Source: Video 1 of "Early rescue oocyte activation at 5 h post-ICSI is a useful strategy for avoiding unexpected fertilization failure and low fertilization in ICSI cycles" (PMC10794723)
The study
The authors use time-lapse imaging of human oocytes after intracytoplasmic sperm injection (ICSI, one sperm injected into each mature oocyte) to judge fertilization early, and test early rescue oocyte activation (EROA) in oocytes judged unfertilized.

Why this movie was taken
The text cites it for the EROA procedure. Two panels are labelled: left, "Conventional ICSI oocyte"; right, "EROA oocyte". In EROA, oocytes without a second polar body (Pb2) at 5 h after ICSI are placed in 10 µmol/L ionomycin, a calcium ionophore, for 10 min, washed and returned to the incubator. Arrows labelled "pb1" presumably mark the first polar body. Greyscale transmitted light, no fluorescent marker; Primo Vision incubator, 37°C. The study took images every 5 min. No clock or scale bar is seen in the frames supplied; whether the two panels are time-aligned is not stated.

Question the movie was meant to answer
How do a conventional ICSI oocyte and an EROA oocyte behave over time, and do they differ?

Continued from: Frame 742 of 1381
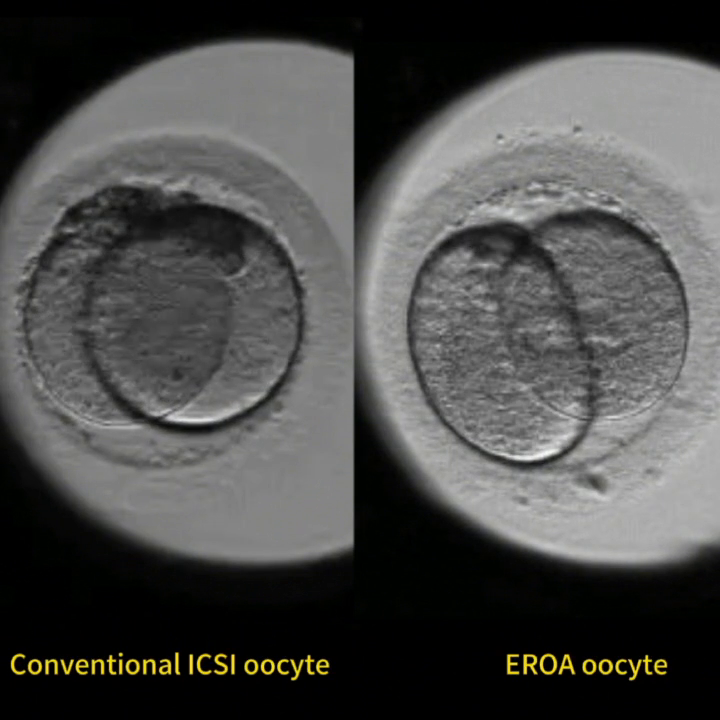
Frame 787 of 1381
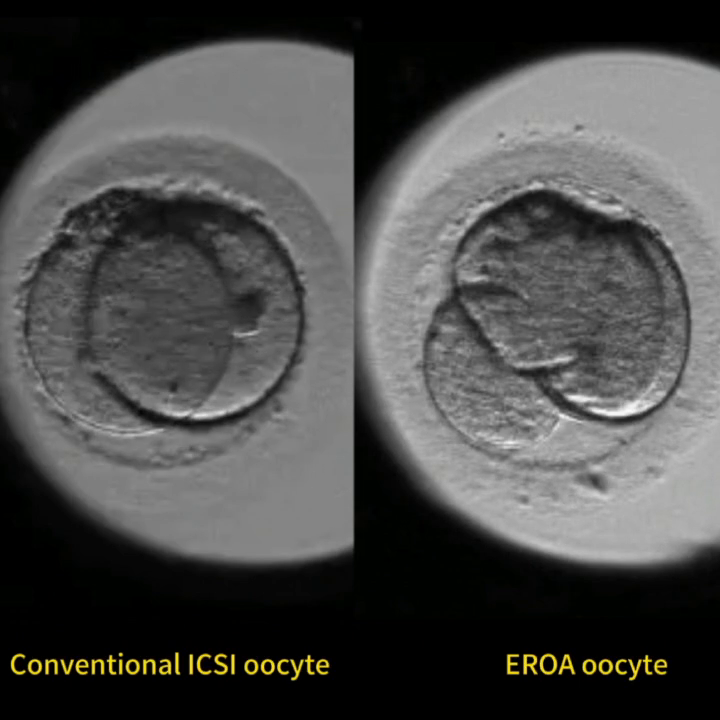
The EROA embryo has probably begun its second round of cleavage, starting with one blastomere. Near the midpoint, a deep cleft abruptly opens at the top of the front cell's broadened outline, with a smaller notch opposite. A boundary then joins them, leaving two lobes in front of the paler outline of the sister cell. That fits a RhoA-driven furrow splitting one blastomere first, since human blastomeres often divide asynchronously. The late lengthening of the front cell in the last interval may have led into this. Late on, the group abruptly rearranges: one cell lies below, while short, incomplete clefts cut into the upper mass. The sister may now be dividing too, or the cells may be rotating, so I would say at least three cells, not four. The small body in the cleft resurfaces as a sphere, probably a polar body or fragment.

The conventional embryo stays at two cells. The dark rounded body slides steadily down beside the overlap, probably a fragment or polar body displaced between or over the blastomeres. Without confirmed time alignment, this lead does not show faster development after EROA.

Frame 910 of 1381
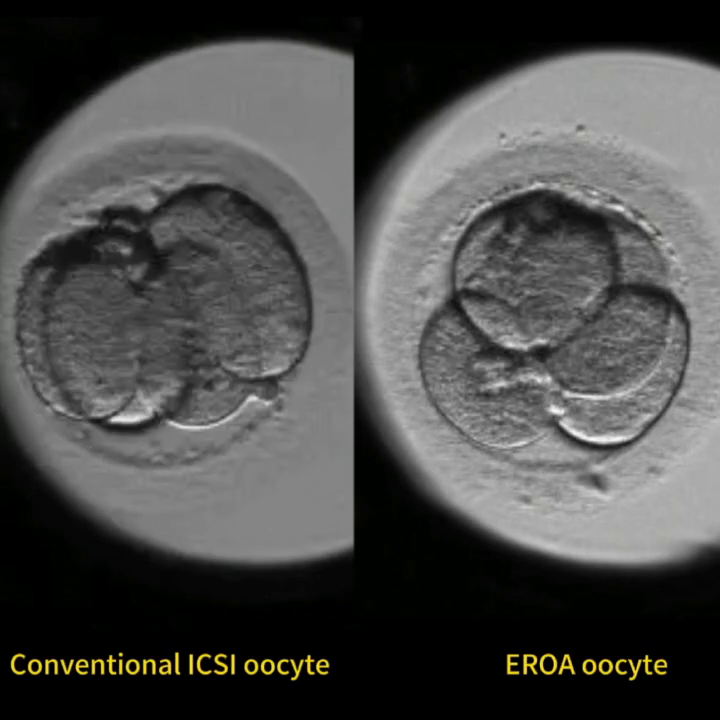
The EROA embryo has probably completed its second round of cleavage, and the conventional embryo now abruptly enters its own. In the EROA embryo, the incomplete clefts soon resolve into three rounded front cells. A curved edge behind the upper and right-hand cells fits a fourth, giving a roughly tetrahedral packing, so those clefts were probably the sister blastomere dividing too. The group then holds still, as expected if cortical tension relaxes and contacts stabilize after cytokinesis. Pale, lumpy material gathers at the central junction, probably small fragments or a polar body caught between cells.

The conventional embryo's two cells first slide back into greater overlap and stay there for most of the interval. Late on, they give way to several lobes with deep clefts, suggesting RhoA-driven furrows in one or both blastomeres. I count at least three cells, possibly four, since nested outlines and trapped fragments hide boundaries. Neither embryo shows distinct nuclei, so cleavage still does not establish normal chromosome segregation or paternal contribution after EROA.

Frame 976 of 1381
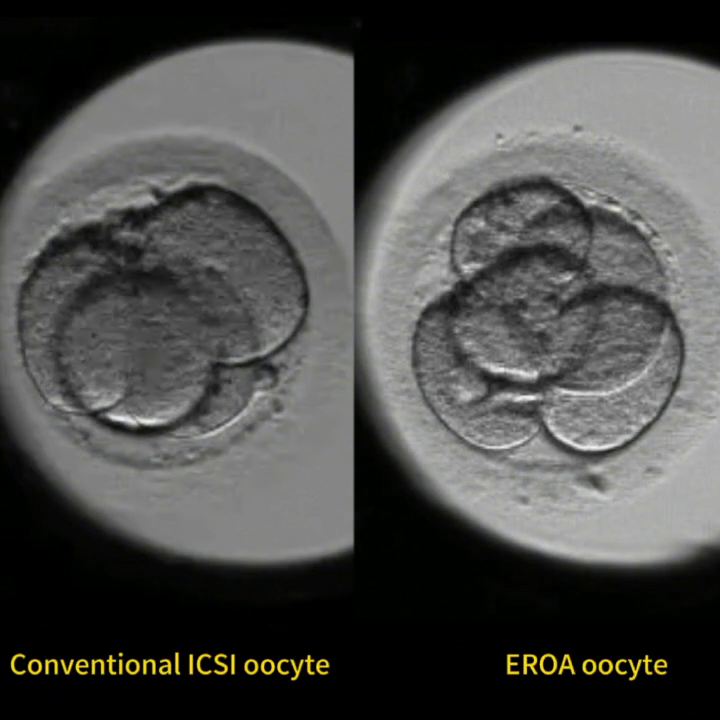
The EROA embryo has probably started its third round of cleavage, with one blastomere dividing ahead of the others. The four cells hold their tetrahedral packing for most of the interval, then the uppermost front cell is abruptly replaced by two smaller rounded cells, one under the zona and one lying over the embryo's centre. Each is roughly four-fifths of the mother's diameter, close to what halving a volume without growth predicts, so this is better explained by RhoA-driven cytokinesis than by rotation. The other three outlines barely move, giving probably five cells. Such asynchrony is common in human embryos, whose early cycles rely largely on maternal RNA and protein.

The conventional embryo's ragged lobes quickly smooth, then settle. A rounded front cell emerges against left, upper-right and lower-right outlines, making four cells likely, with completed furrows and relaxing cortices. Fragments remain in the upper cleft. Distinct nuclei are still unresolved, so chromosome content after EROA remains unknown.

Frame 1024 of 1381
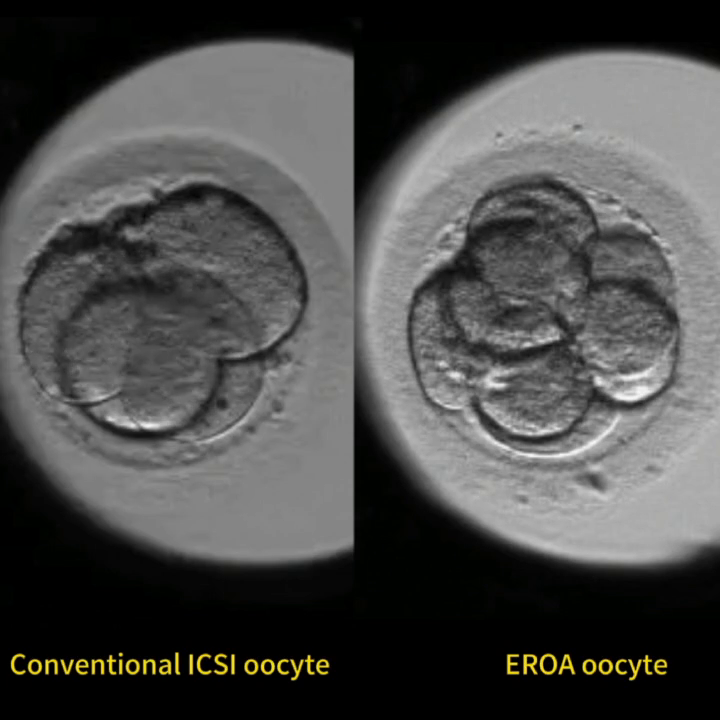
The EROA embryo carries its third round of cleavage through most of its blastomeres and probably nears eight cells. Soon after the uppermost cell's division, the left blastomere gives way to a cell at its flank and another below it, while a straight boundary crosses the right-hand outline and then separates two rounded lobes. Two nearly synchronous RhoA-driven furrows would explain this. The cells then shift more slowly, until the lower right cell's large outline is abruptly replaced by a smaller cell in front of the lowest one, with a cleft beside its right neighbour. That could be another division or a cell sliding into a gap. I count at least seven. Their outlines remain sharp, so E-cadherin-based compaction has not visibly begun. In other human embryos, major genome activation occurs around the four- to eight-cell stage, but these frames cannot show it.

The conventional embryo holds four cells without new furrows, probably between divisions. A small dark granule is clear again over its lower right cell; a similar granule lay near the lower edge of the two-cell embryo and over this cell during its division, so it is more likely an inclusion carried along than a newly displaced fragment.

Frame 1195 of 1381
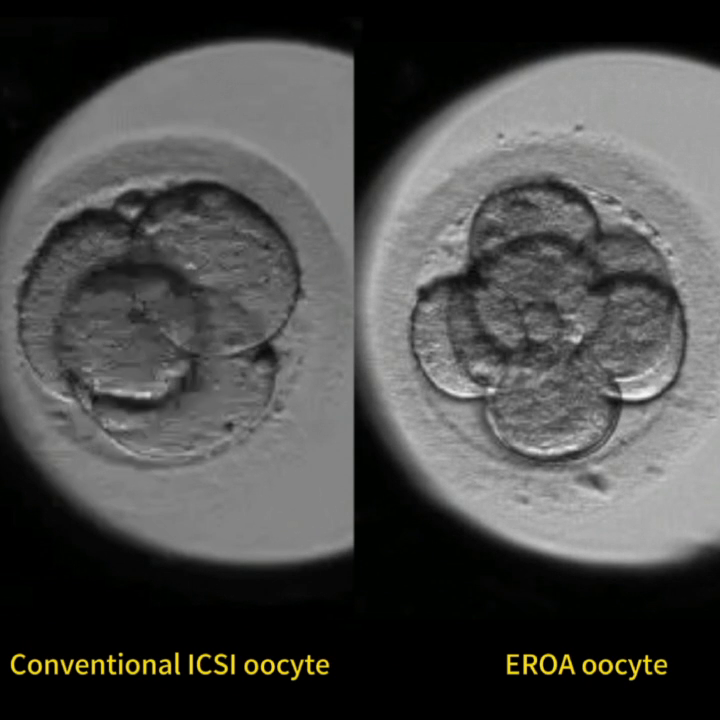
The EROA embryo pauses at seven or eight cells and tightens its packing. Early in the interval the lower front cell slides down until it fills the space against the zona. The sharp dark cleft above it softens, and the group then nearly holds still. No new furrow appears, so the last large change was probably cytokinesis followed by settling, as cortical tension falls and E-cadherin contacts spread. Outer outlines stay deeply scalloped, so this is not compaction. Small outlines, about a quarter of a cell's width, come and go near the centre from the first part of the interval onward; they could be an interphase nucleus, a trapped fragment or crossing cell edges.

The conventional embryo stays put for most of the interval, then abruptly enters what is probably its third round of cleavage. The front cell shifts upward and rounds, the cell beneath it broadens right across the embryo, and a new pale edge appears at the lower left below the front cell. Mitotic rounding and anaphase elongation, with a fifth cell beginning to separate, explain this better than sliding alone, and the zona barely moves. Fragments separate in the clefts. I count four cells and perhaps a fifth.

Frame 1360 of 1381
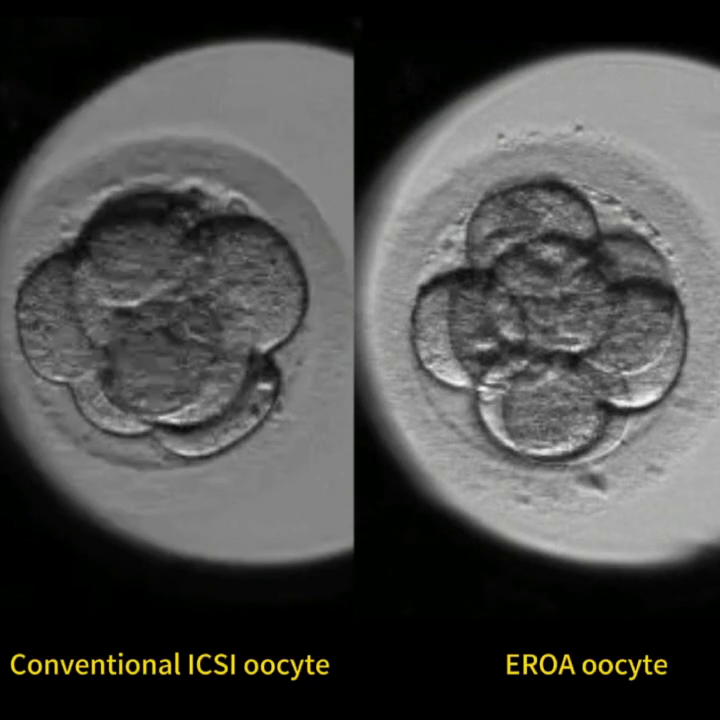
The conventional embryo is now going through its third round of cleavage, one blastomere after another. Early on, the lower cell's broad outline gives way to two lobes with a notch between them, while the upper-right cell draws away from its neighbour across a deep cleft and becomes smaller, possibly dividing too. Later the broad left cell is replaced by a smaller flank cell and an upper cell with a boundary between them, as expected of a RhoA-driven furrow. The lobes then settle, giving at least six cells. The new lobes continue the lower-left edge seen at the end of the last interval, so that repacking was the start of this round. Dark fragments stay crowded under the zona.

The EROA embryo keeps its outer layout. Its small central outline gives way to larger, overlapping arcs, and a second edge appears behind the lowest cell, so slow tilting or one hidden division is possible. That makes an interphase nucleus a weaker explanation for the central outline. I count about eight cells, still scalloped and uncompacted. Both embryos cleave repeatedly, but normal fertilization or equal viability after EROA remains unproven.

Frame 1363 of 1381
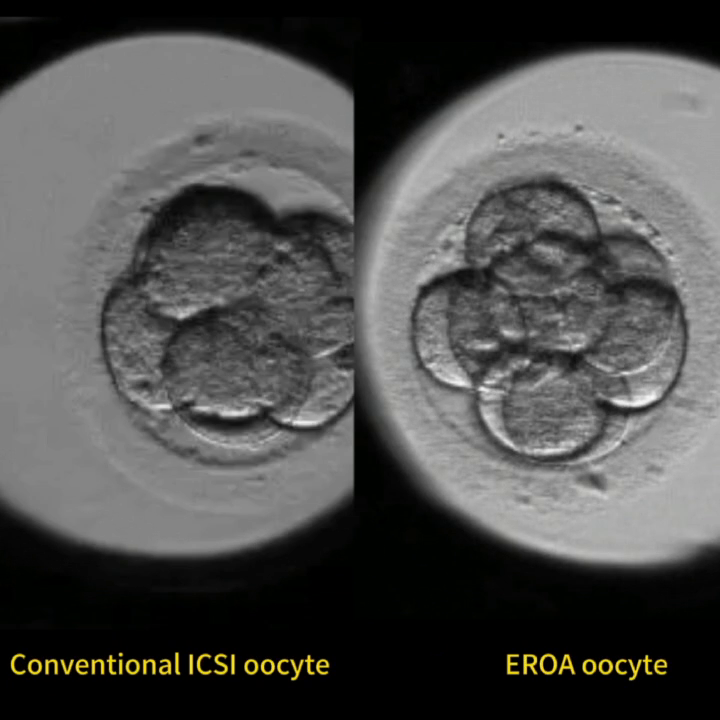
The conventional embryo has most likely been turned by handling, not by anything its cells did. In one step the zona and blastomeres move together toward one side while the well's rim shifts the other way, and part of the embryo leaves the view. A different face now shows: fragments no longer crowd the upper cleft, clear perivitelline space opens there, new specks lie on the zona, and a rounded lower cell sits in front of a broad upper one. Cytokinesis would change individual cells but would not move the zona. The blastomeres stay smooth and intact, so I see no lysis or compaction. New boundaries cannot be read as divisions from this angle, and the cell count of at least six cannot be updated.

The EROA embryo stays in place at about eight cells, scalloped and uncompacted, with only slight changes in its central overlapping edges. Because only one record jumps, the panels were probably not handled together here.

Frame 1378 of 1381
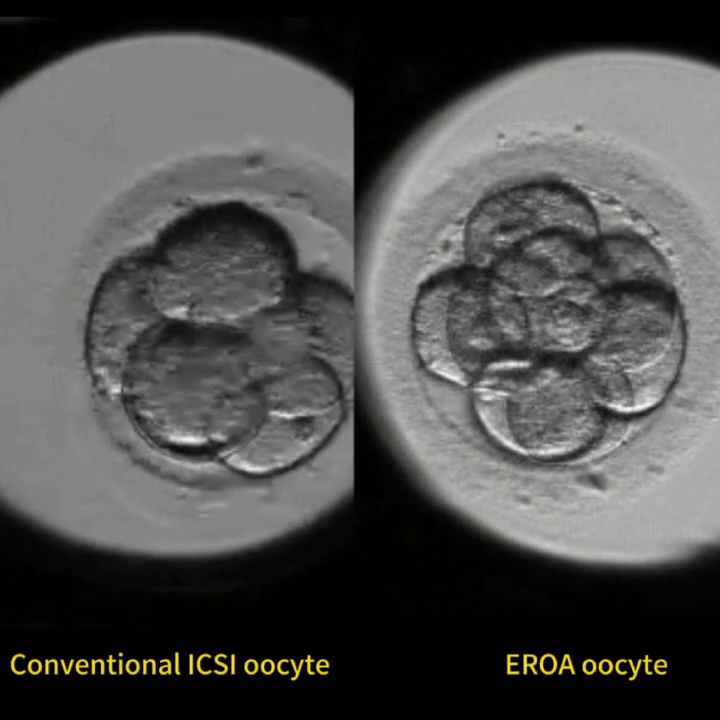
The conventional embryo is probably still rolling and settling, carried with its zona. The zona and cells drift together over most of the interval and then nearly stop, while a speck on the zona moves the opposite way to the left cells, as in rotation. This gradual movement weakens my claim of a single handling step, though a disturbance may have started it. The turn exposes lower-right cells with a cleft and a dark granule between them, probably a trapped fragment. The broad upper outline becomes a distinct round cell beside a deep notch; cytokinesis is possible, but the changing view could produce the same result. About six outlines are visible, consistent with the earlier minimum.

The EROA embryo keeps its outer layout while its inner cells shift. A rounded central outline sharpens with a smaller ring inside, perhaps a cell with an interphase nucleus or overlapping fragments, and a new arc appears beside the lowest cell. Sliding or a hidden division could explain this, so I still count about eight. Both embryos remain scalloped and uncompacted.

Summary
The movie follows two sperm-injected human eggs as they leave metaphase II arrest and cleave. Calcium normally triggers exit by causing cyclin B destruction; ionomycin supplies that signal artificially. Without a clock, times are frame numbers. The conventional egg is labelled as extruding Pb2, and a pale strip forms at that site by 145; a rounded body resolves there only later. The EROA egg shows no Pb2 then. After a gap from frame 193, when treatment probably occurred, a pale body emerges abruptly from its cortex near 244. One convincing pronucleus forms by 436 and disappears near 541, before furrowing at 583. The egg then reaches at least three cells by 787, probably four near 800, five by 976 and about eight by the end. The conventional egg shows low-contrast pronuclei, probably two, from about 487 until they fade near 610. It most likely divides at 658, with its daughters stacked along the light path, sheds fragments by 691 and is clearly two-celled by 742. It is probably four-celled by 976, starts its next round near 1195 and has at least six cells by 1360. Neither embryo visibly compacts, and the zona holds each group of cells together throughout.

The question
The movie answers partly. It shows that both eggs can expel Pb2, form pronuclei, break them down and cleave repeatedly, and that they differ in when Pb2 appears: before the check in the conventional egg (145) and after treatment in the EROA egg (244). This order fits ionomycin restarting a stalled egg, but late spontaneous activation remains possible without an untreated, arrested control. The gap from pronuclear loss to first cleavage looks similar, about 40 to 50 frames in each, if both panels play at one rate. The EROA embryo is ahead at pronuclear loss, first cleavage (583 against 658) and later cell number, and fragments less, but unstated panel alignment and one egg per group prevent conclusions about speed or quality. Normal fertilization is probable in the conventional egg but not secure, because its second pronucleus is faint; it is not shown in the EROA egg. The movie ends before blastocyst formation.

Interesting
First, the EROA egg shows only one convincing pronucleus (436) before cleaving, whereas the conventional egg probably shows two. Sperm chromatin may have failed to decondense, or a second pronucleus could be late, fused or out of focus. In other work, single-pronucleus eggs give haploid, diploid or mosaic embryos, and haploid ones mostly carry only the egg's genome despite sperm entry [PMC4334058]. My confidence in sperm failure is low. Multi-plane imaging and parent-specific genotyping of single blastomeres would distinguish these.

Second, the conventional egg contracts by about 6% in diameter (655), then blebs (658 to 667) and sheds vesicles around first cleavage (691), while the EROA egg divides more cleanly. Uneven actomyosin tension or spindle–cortex mispositioning could explain this. The fragmentation is fairly certain, its cause uncertain. Live actin and chromosome imaging in donated research zygotes, plus sequencing of fragments, would test it.

Third, a pale inclusion in the EROA egg, absent from the frames before the gap but present when the egg returns at 226, outlasts the pronucleus and passes into one blastomere. It may be a vacuole; less likely, a smooth endoplasmic reticulum cluster that could affect calcium handling. Handling may simply have rotated it into focus. Confidence in its identity is low. Membrane dyes or electron microscopy, comparing treated and untreated eggs, would identify it.

